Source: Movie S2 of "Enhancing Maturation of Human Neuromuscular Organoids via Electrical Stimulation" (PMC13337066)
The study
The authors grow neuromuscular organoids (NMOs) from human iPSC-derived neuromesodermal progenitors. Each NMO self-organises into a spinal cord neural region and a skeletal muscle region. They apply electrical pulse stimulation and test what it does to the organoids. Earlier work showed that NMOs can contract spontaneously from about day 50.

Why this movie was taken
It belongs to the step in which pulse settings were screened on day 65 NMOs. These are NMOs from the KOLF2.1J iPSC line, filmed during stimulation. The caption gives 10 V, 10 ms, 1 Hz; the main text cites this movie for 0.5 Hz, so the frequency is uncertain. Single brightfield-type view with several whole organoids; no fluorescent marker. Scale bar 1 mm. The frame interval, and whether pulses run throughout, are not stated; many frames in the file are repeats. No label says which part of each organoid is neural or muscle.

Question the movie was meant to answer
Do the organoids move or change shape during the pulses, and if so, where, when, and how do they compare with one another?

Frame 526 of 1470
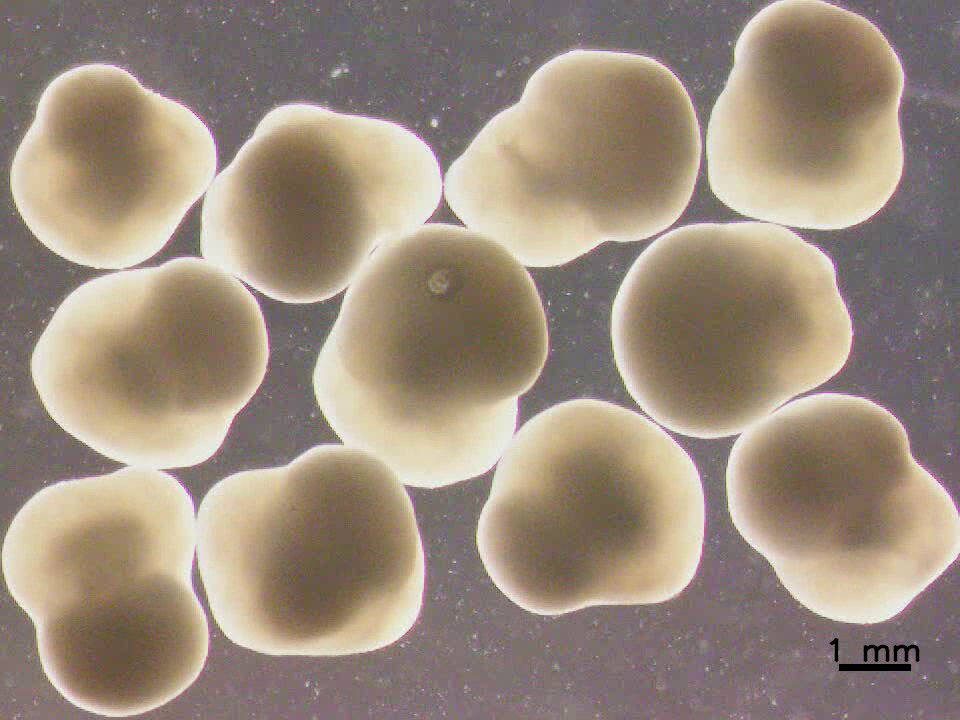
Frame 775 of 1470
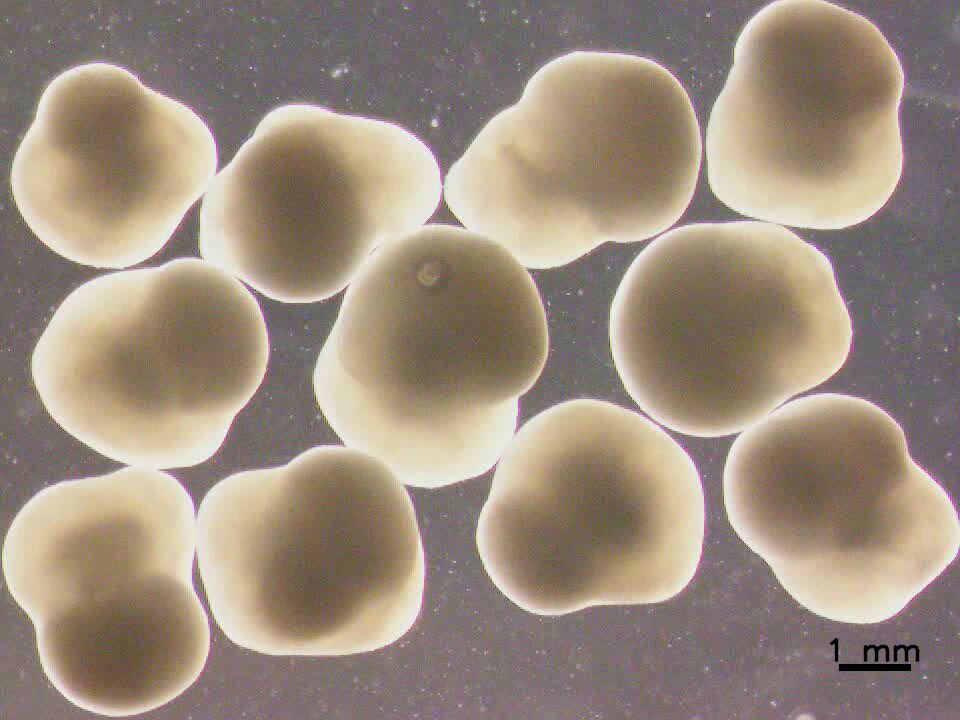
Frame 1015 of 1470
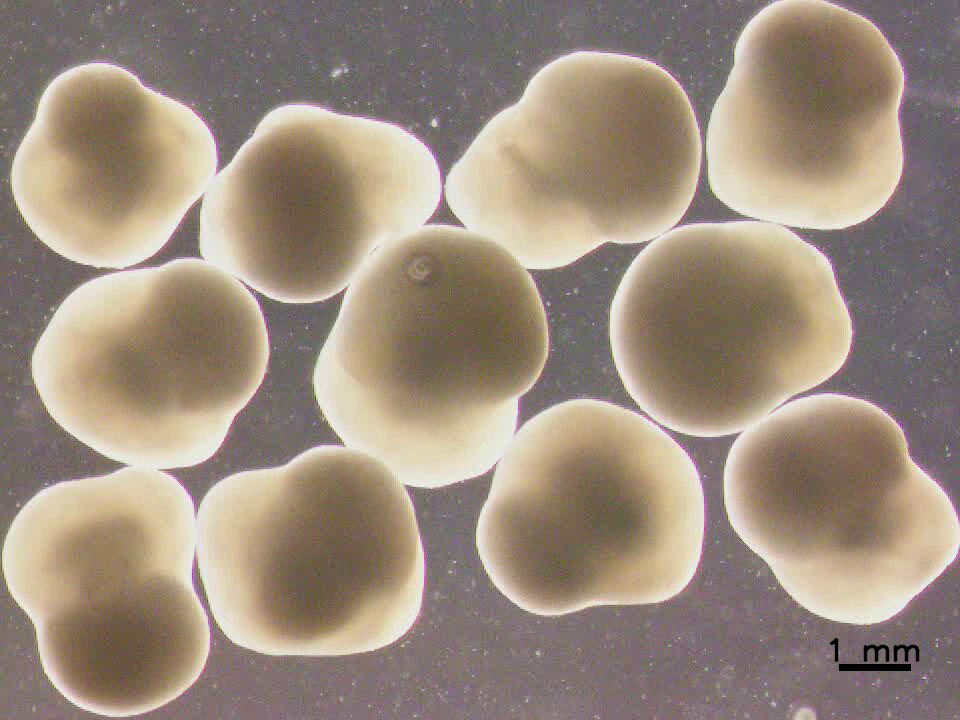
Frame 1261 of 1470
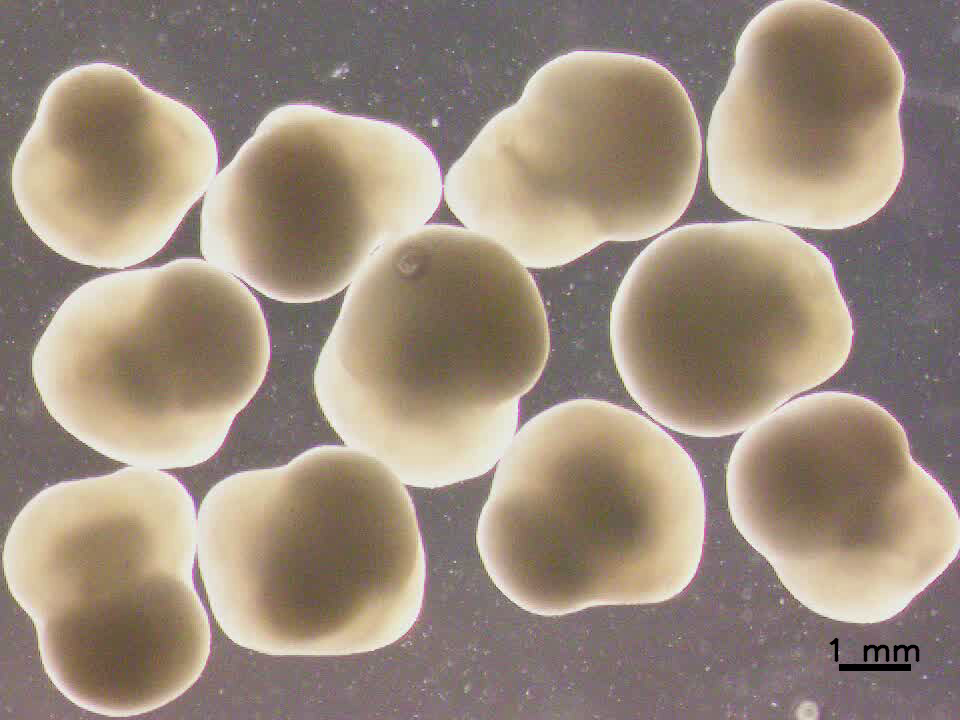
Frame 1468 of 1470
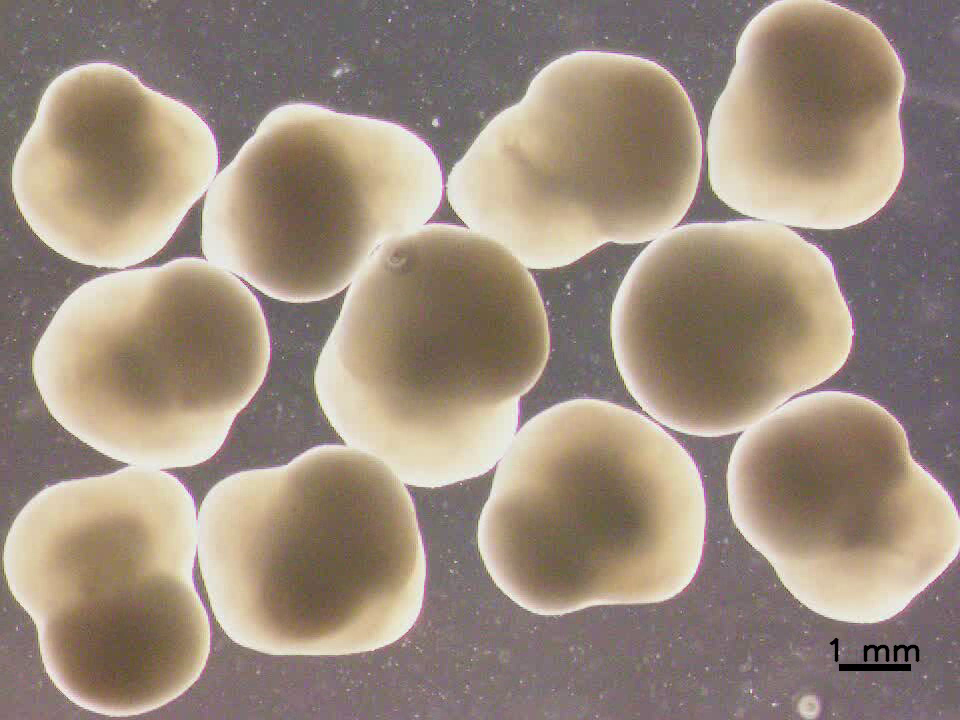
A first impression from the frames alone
The seven large contractions all fall on odd-numbered beats and at nearly the same phase, suggesting a hidden two-beat rhythm in the drive or the tissue. The notes place the larger, longer contractions near frames 619, 667, 764, 907, 1103, 1249 and 1345. Counting beats from onset at about frame 271 with a 24.2-frame period puts them on beats 15, 17, 21, 27, 35, 41 and 45. The gaps are therefore about 2, 4, 6, 8, 6 and 4 beats, all even. With random parity, seven of seven matching has a probability of about 1 in 64, and I noticed it after the fact. Each peak comes about 7 to 10 frames after its expected pulse. Free-running motor bursts should start at any phase, so the phase lock favours failed or successful recruitment by the pulse itself. Two causes are possible. If the stimulator alternates polarity, some fibres or axons may be near threshold for one polarity only, and a full polarity cycle would then last two beats, which might also bear on the 0.5 Hz versus 1 Hz discrepancy. Alternatively, a refractory or calcium-reload process in these fibres could last more than one beat, as in alternans. Nothing in the background says that polarity alternates.

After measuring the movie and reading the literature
Paced organoids alternate between two contraction patterns
In one dish of lab-grown human nerve-muscle tissue shocked about once a second, at least five of eleven organoids came to respond differently to odd and even shocks, for a reason the movie cannot settle but which may be that the shock direction flips each time.

The cause is untested: the movie records no waveform and no reversed or fixed-polarity run exists. One measurement also argues against the simplest cause. With that said, the observation stands.

The first reader noticed that seven unusually large contractions of one organoid all fell on beats of one parity. They do: 7 of 7 are on even beats counted from zero, the even spacing survives any plausible period, and they are all-or-none, scoring 3.24-3.98 against 1.35 or less for every other late beat. A second organoid, at the lower right, has 5 of 5 large events on the same parity. Three coincide with the first organoid's, so the 12 events cover 9 distinct beats.

Events noticed afterwards are thin evidence. The independent support comes from three left-hand organoids that do not show those events. After about the thirteenth pulse, twitch shape reveals the parity of 35 of 35 held-out beats in each, and their motion peaks at exactly half the beat rate. They contract more on odd beats; the upper central organoid and one neighbour contract more on even beats; in one organoid different edges move on alternate beats. Three more organoids pass nearly as well, two do not convincingly, and background is negative, so a camera or encoding artefact is unlikely. The central organoids' own scores are partly carried by the seven events, and touching neighbours are not independent.

The leading explanation, about 60%, is a drive with a two-pulse cycle, probably alternating polarity. It keeps parity through gaps of up to eight beats without tissue memory, and predicts opposite preferences and changed moving regions. It could also reconcile the paper's biphasic AC 0.5 Hz pulses with captions of 1 Hz, which is inference.

Against it, the late pattern appears with reversed sign in the first dozen beats of the same three organoids (0, 1 and 2 of 10). A fixed alternating drive does not predict that; a tissue rhythm whose phase resets would, as would a dropped pulse. True alternans therefore keeps about 25%. The effect is also weak in S1, with one clear organoid of 13, and absent in four of four single-organoid movies, although those tests are less sensitive.

The paper reports synchronous responses with full relaxation. I found no mention of alternation in the passages read, but no figure images were available to check. Polarity-dependent excitation is textbook; its odd-even appearance in these organoids I did not find in eight searches. If confirmed in a run with a logged waveform, it would mean that one pulse rate can train different fibres on alternate pulses.

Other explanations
1. Tissue alternans or a refractory/calcium process lasting more than one beat, about 25%. For: develops during the train; the sign change between early and late beats in T2, TL and ML is natural for a tissue rhythm and awkward for a fixed external one. Against: no slip over beats 13-48; UC and BR return on the same parity after gaps of up to 8 and 6 beats; T2 changes moving region. A common onset shock could set the phase.
2. One or two alternating organoids moving their neighbours, about 8% as the whole explanation. For: UC, C and MR share the events; TL, T2 and ML lie side by side, so truly independent sources may be as few as two or three. Against: BR has its own events (beats 18, 30), and T2's spectrum lacks UC's sidebands. It does not itself explain why the source alternates.
3. Sampling or encoding artefact, about 3%. Against: 8.055 kept frames per beat cannot alternate; BL and background are negative late in the train. For: a background patch gave p=0.01 in early beats, so only late results are used.
4. Free-running motor bursts as the whole explanation, about 4%. For: isolated large events. Against: 12 of 12 of one parity in UC and BR.

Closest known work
Nearest opened: PMC13337066 (source, opened): same movie and device, reports synchronous responses; left as new is the odd-even split in this dish. PMC6611624 (cardiac spheroids in a C-Pace EP, opened by keyword): related stimulator; returned passages give no polarity cycle or odd-even response. PMC13394671 (C2C12 stimulation review, opened by keyword): the only hit was a reference title on biphasic charge-balanced impulses. Abstract openings only, not opened: PMC4534030 (neuronal activation depends on neuron-field interaction); PMC8588460 (polar asymmetry in electroporated cardiac myoblasts). Polarity-dependent excitation is textbook knowledge. Eight searches of titles and abstracts found no odd-even contraction in paced neuromuscular organoids; that is a limited search.

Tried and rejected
Late pattern in beats 2-11: not followed, and reversed in T2, TL, ML; I had first reported this only as absent. Early self-template tests: mixed, with a positive background patch, so not used. Early amplitude alternation: only BL significant (11/11, p=0.01), an organoid with none later. Whole-frame motion as parity readout: not pursued. Outlier beats by deviation from neighbours: swamped, one hit in B2. S7, S26, S27, S28: negative; fitted periods of S7 (29.93) and S26 (30.06) differ from S27/S28 (about 30.6), weakening the per-beat test; the spectral test needs no beat numbering and was also negative, with fundamentals 36-178x background. Curare movie S11 could not be viewed and was not opened. Whether the sign reversal is a real phase slip, a dropped or extra pulse, or a different early pattern was not tested; no calls remained. The first reader's 1 in 64 was post hoc; the independent support is TL, T2 and ML, not UC's own ordinary beats.

